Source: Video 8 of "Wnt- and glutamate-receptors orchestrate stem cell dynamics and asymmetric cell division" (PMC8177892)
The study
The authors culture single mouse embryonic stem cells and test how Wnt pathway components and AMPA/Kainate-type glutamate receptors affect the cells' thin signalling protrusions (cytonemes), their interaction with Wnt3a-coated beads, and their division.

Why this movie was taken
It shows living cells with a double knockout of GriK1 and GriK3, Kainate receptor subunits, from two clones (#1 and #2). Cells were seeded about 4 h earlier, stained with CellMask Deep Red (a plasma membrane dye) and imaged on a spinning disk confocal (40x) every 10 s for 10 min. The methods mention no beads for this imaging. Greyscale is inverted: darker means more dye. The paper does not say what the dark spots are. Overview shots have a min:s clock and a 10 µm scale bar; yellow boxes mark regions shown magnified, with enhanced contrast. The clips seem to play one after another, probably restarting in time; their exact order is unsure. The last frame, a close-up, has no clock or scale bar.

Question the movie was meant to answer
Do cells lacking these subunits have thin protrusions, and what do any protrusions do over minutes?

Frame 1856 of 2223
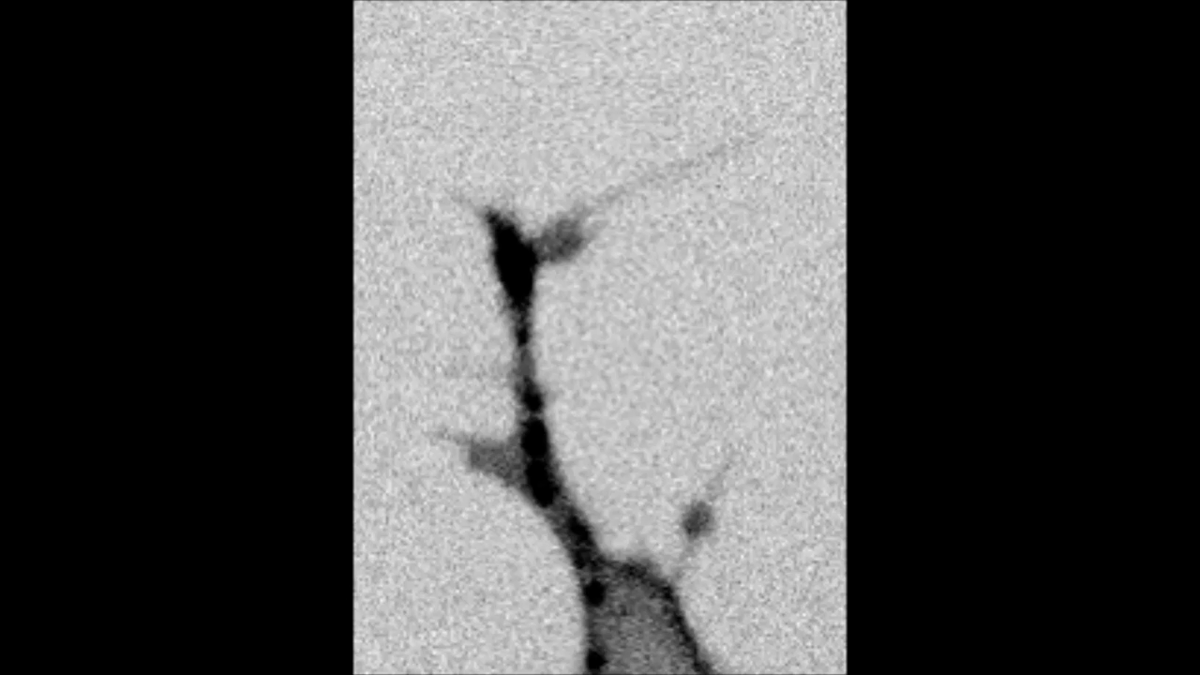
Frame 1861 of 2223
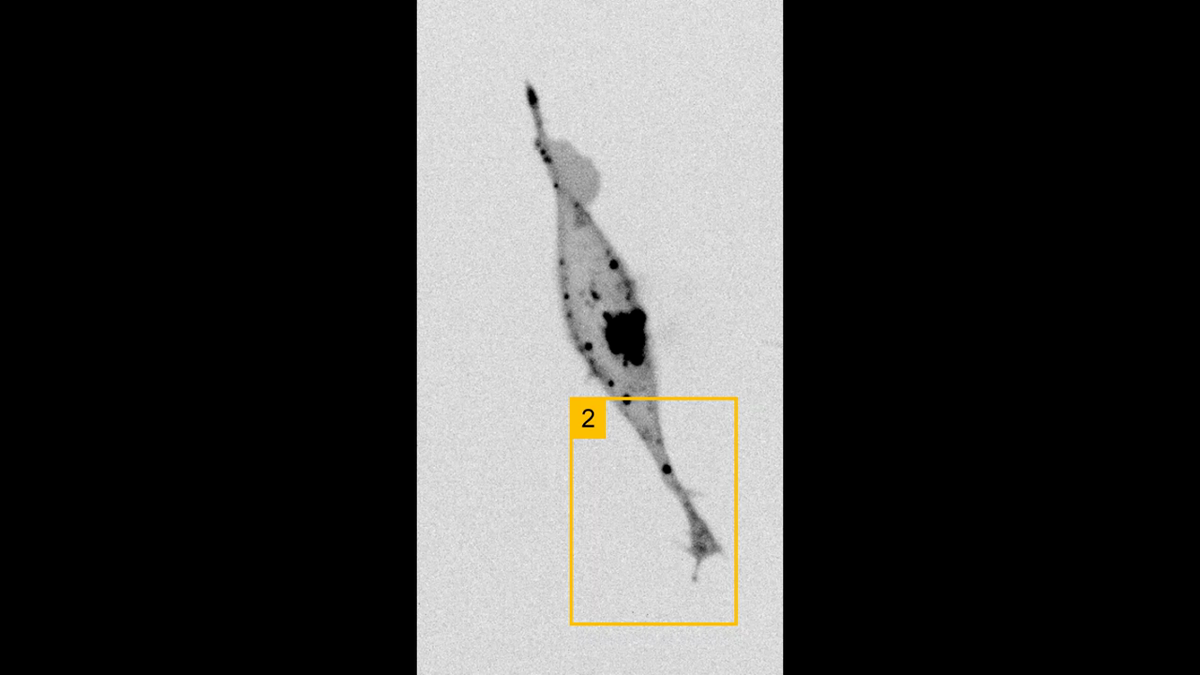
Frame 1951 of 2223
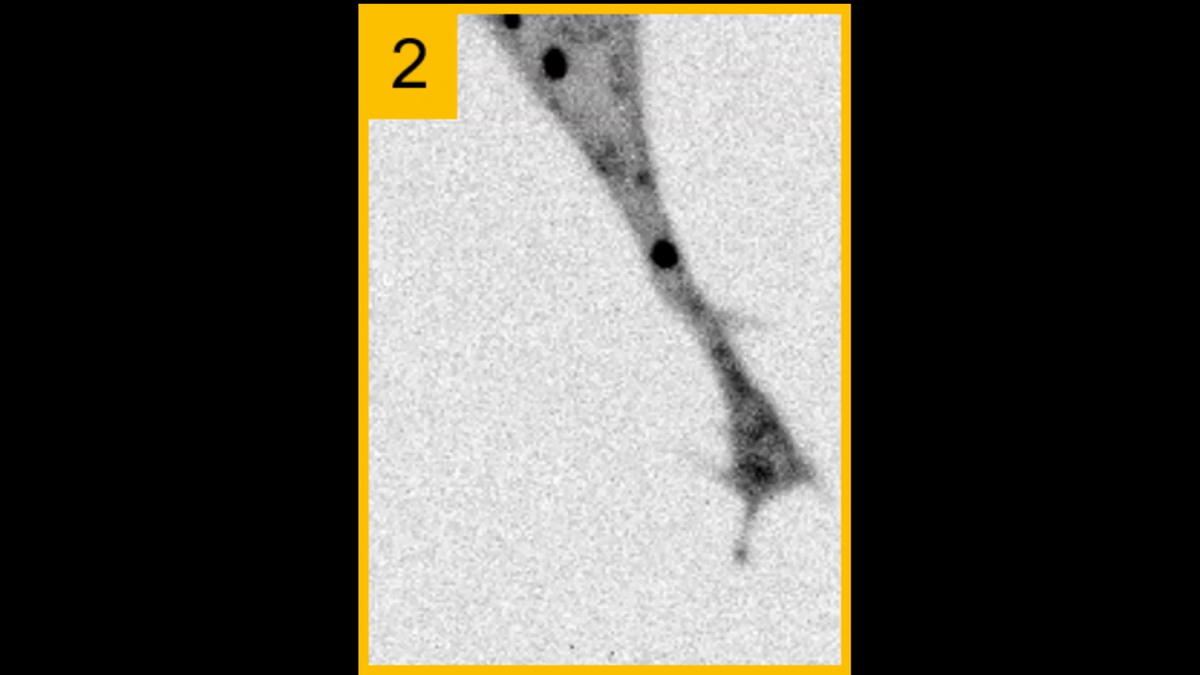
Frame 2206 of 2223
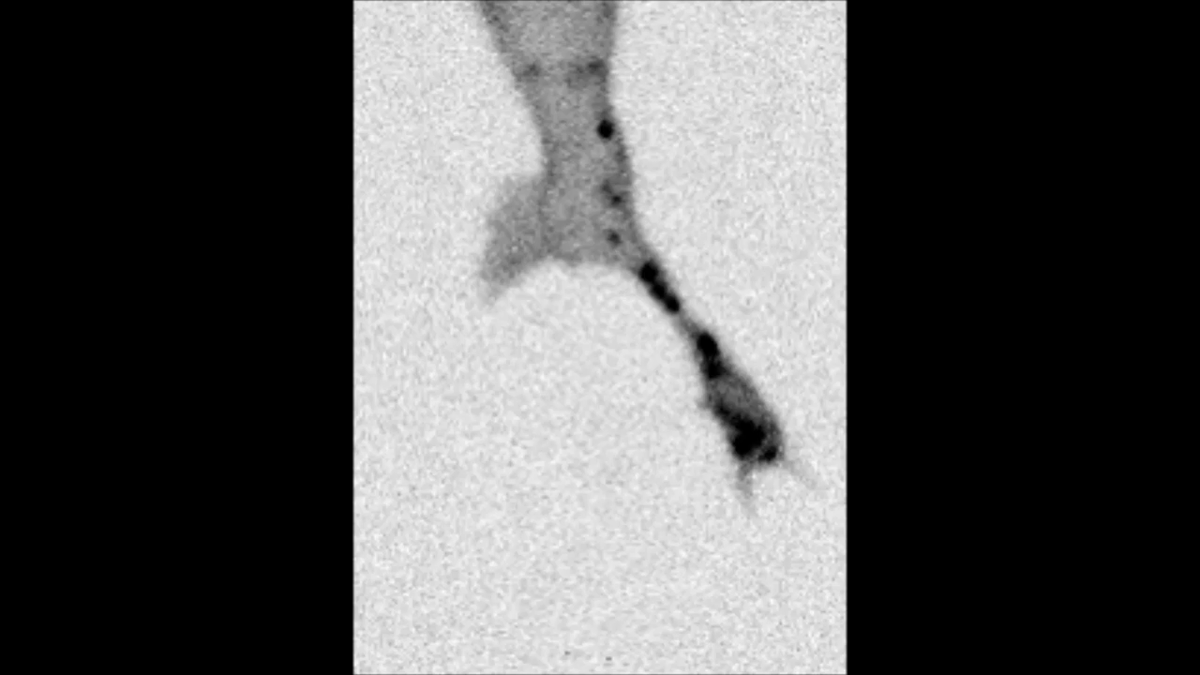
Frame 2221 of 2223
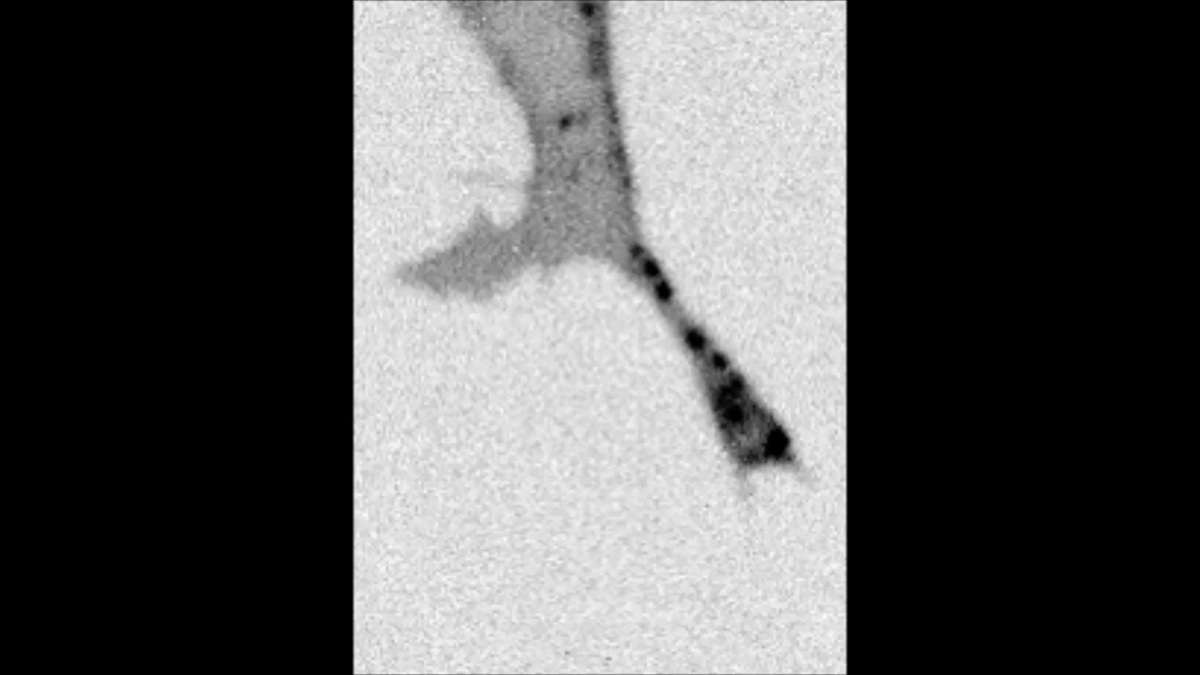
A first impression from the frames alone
Bead-bearing threads recur at the same fan corner, and one bead shuttles out and back. Seen: a knob sits near the end of the first thread (1951, 2046). After that thread shortens, another from the same side of the fan carries a compact dark bead with faint thread continuing past it (2104). The continuous notes record the bead moving about 2 µm outward and then back. Recurrence at one corner suggests a persistent site that loads or traps material. Inference: the bead could be a vesicle carried on actin, a membrane swelling, or an endocytic event in the thread. Cytonemes are known to carry signalling components in other systems, so cargo movement without GriK1/GriK3 would be worth establishing.

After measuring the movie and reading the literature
A dye-bright bead moves out and back
Once, in one mutant stem cell, a compact dye-bright bead moved about one and a half micrometres out along a thin thread whose tip stayed further out, and was back at the cell roughly a minute and a half after setting off; what the bead is was not tested.

What cannot be tested comes first: this file has one dye and one plane, so what the bead is and what moves it remain open. The complete trip was seen once, in one of two cells here, and in none of three other movies.

The observation itself holds. In the clone #2 cell, the lower corner of the terminal fan bears a thread with a weak knob; the thread shortens, and later a second thread carries a compact dark bead. Frames 1953-2037 are a held still, so the first thread moves only from about 2041. The bead goes from y=531 to 562 px, returns to 533 and merges at 2121: about 1.65 µm out in about 41 s and 1.55 µm back in about 27 s (scale; clock).

The proposed refutation was that the bead just tracks the tip. On the way out it does not: the gap shrinks from 3.5 to 1.2 µm while the tip moves under 1 µm, and a second tracer agrees in the four frames where it worked. On the way back only one step, 0.85 µm, is independent of the tip; by 2117 the thread itself is withdrawing. Signal is steady once the bead is round, but lower at 2097 when it is still a stub. The overview shows the same trip.

The interpretation is only partly supported. The first knob is half as bright and goes with its thread's withdrawal. The right corner of the fan also makes threads with dark spots, so a special loading site is not shown. Clone #1 has beads on a side branch (745-761) and GriA3/4dKO threads have nodes, without a tracked return. WT has a recurring corner spot; Lrp5KO threads in two clips are bare. One WT cell cannot support a genotype claim.

A dye-loaded internal compartment in a filopodium fits best (inference): staining was 15 min at 37°C, the cell is full of dark spots, and thin ESC cytonemes lack tubulin. A sliding membrane bulge is a close rival, because the bead starts as a stub and Video 7 veils condense into nodes. Its outward speed is slower than the MYO10 recovery rate.

The paper does not describe it; its still of this cell magnifies the other end, though stills of other genotypes show beaded protrusions. Vesicles in mouse cytonemes are known, so this is a single new case of a known kind.

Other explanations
1. Plasma-membrane bulge or collapsed veil sliding on the shaft, about 35%. For: stub precursor; in Video 7 clone 1 a veil on a thread condenses to dark nodes and reopens (933-989; 1013-1029), and one node there stays at about 4.6-5.2 µm over 957-981 instead of travelling (same pixel scale assumed). Against: bead 3-6 times brighter than thread and steady while moving.
2. Bend or loop in z, about 7%. For: one plane only; filopodia buckle. Against: constant roundness over five samples with straight thread through it. Not excluded.
3. Outside particle, about 3%. Against: emerges from and merges with the fan.
4. Persistent loading site: not supported as such. Three excursions from the lower corner, but knob 1 is half as bright and moves with its thread's withdrawal, and the right corner also makes threads with dark spots (1265, 1277, 1309-1313).
5. Caused by GriK1/GriK3 loss: no evidence. Beads also in GriA3/4dKO; too few cells to compare frequencies (1 WT cell).

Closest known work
Nearest: PMC7968926 (passages opened): vesicles inside NIH3T3 cytonemes by EM, SHH puncta travelling along cytonemes, MYO10-dependent. Same: compact carrier in a cytoneme. Differs: labelled cargo, sending cells, faster. Left as new: one unlabelled out-and-back trip in an ES cell.
PMC7132109 (passages opened): ESC cytonemes are actin-based, tubulin only in large ones, 58.9% with LRP6; moving beads inside threads not described in passages read; SI not read.
PMC8960877 (passages opened): filopodia twist and buckle, surface bead carried inward at 150 ± 131 nm/s. Differs: external bead.
PMC5665483 (passages opened): Hh/SHH puncta in fixed cytonemes; cites exosome and EGF-receptor transport.
PMC6086664, PMC10764289: abstracts only, Wnt8a and Wnt5b-Ror2 on cytonemes.

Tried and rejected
Close-up to overview registration gave no fixed offset; the match rests on the same bead trip seen by eye. A fixed row threshold lost the faint distal thread, so the tip was re-measured. The first overview bead search picked the fan edge in several frames and was replaced. The second tracer ran back into the fan at 2089, 2097, 2105 and 2117 (length stuck at 13.76 µm), failed on clone #1 frame 765 and saturated its range on most Video 7 frames; only frames with plausible lengths are used. Clone #1 side branch: a bead 2.5-4.0 µm out over 745-761 with the tip at 5.0-7.6 µm, but base points were set by hand and no return was tracked. WT thread: only weak peaks, at most about 13 SD, no bead. A special corner and a genotype effect were dropped.

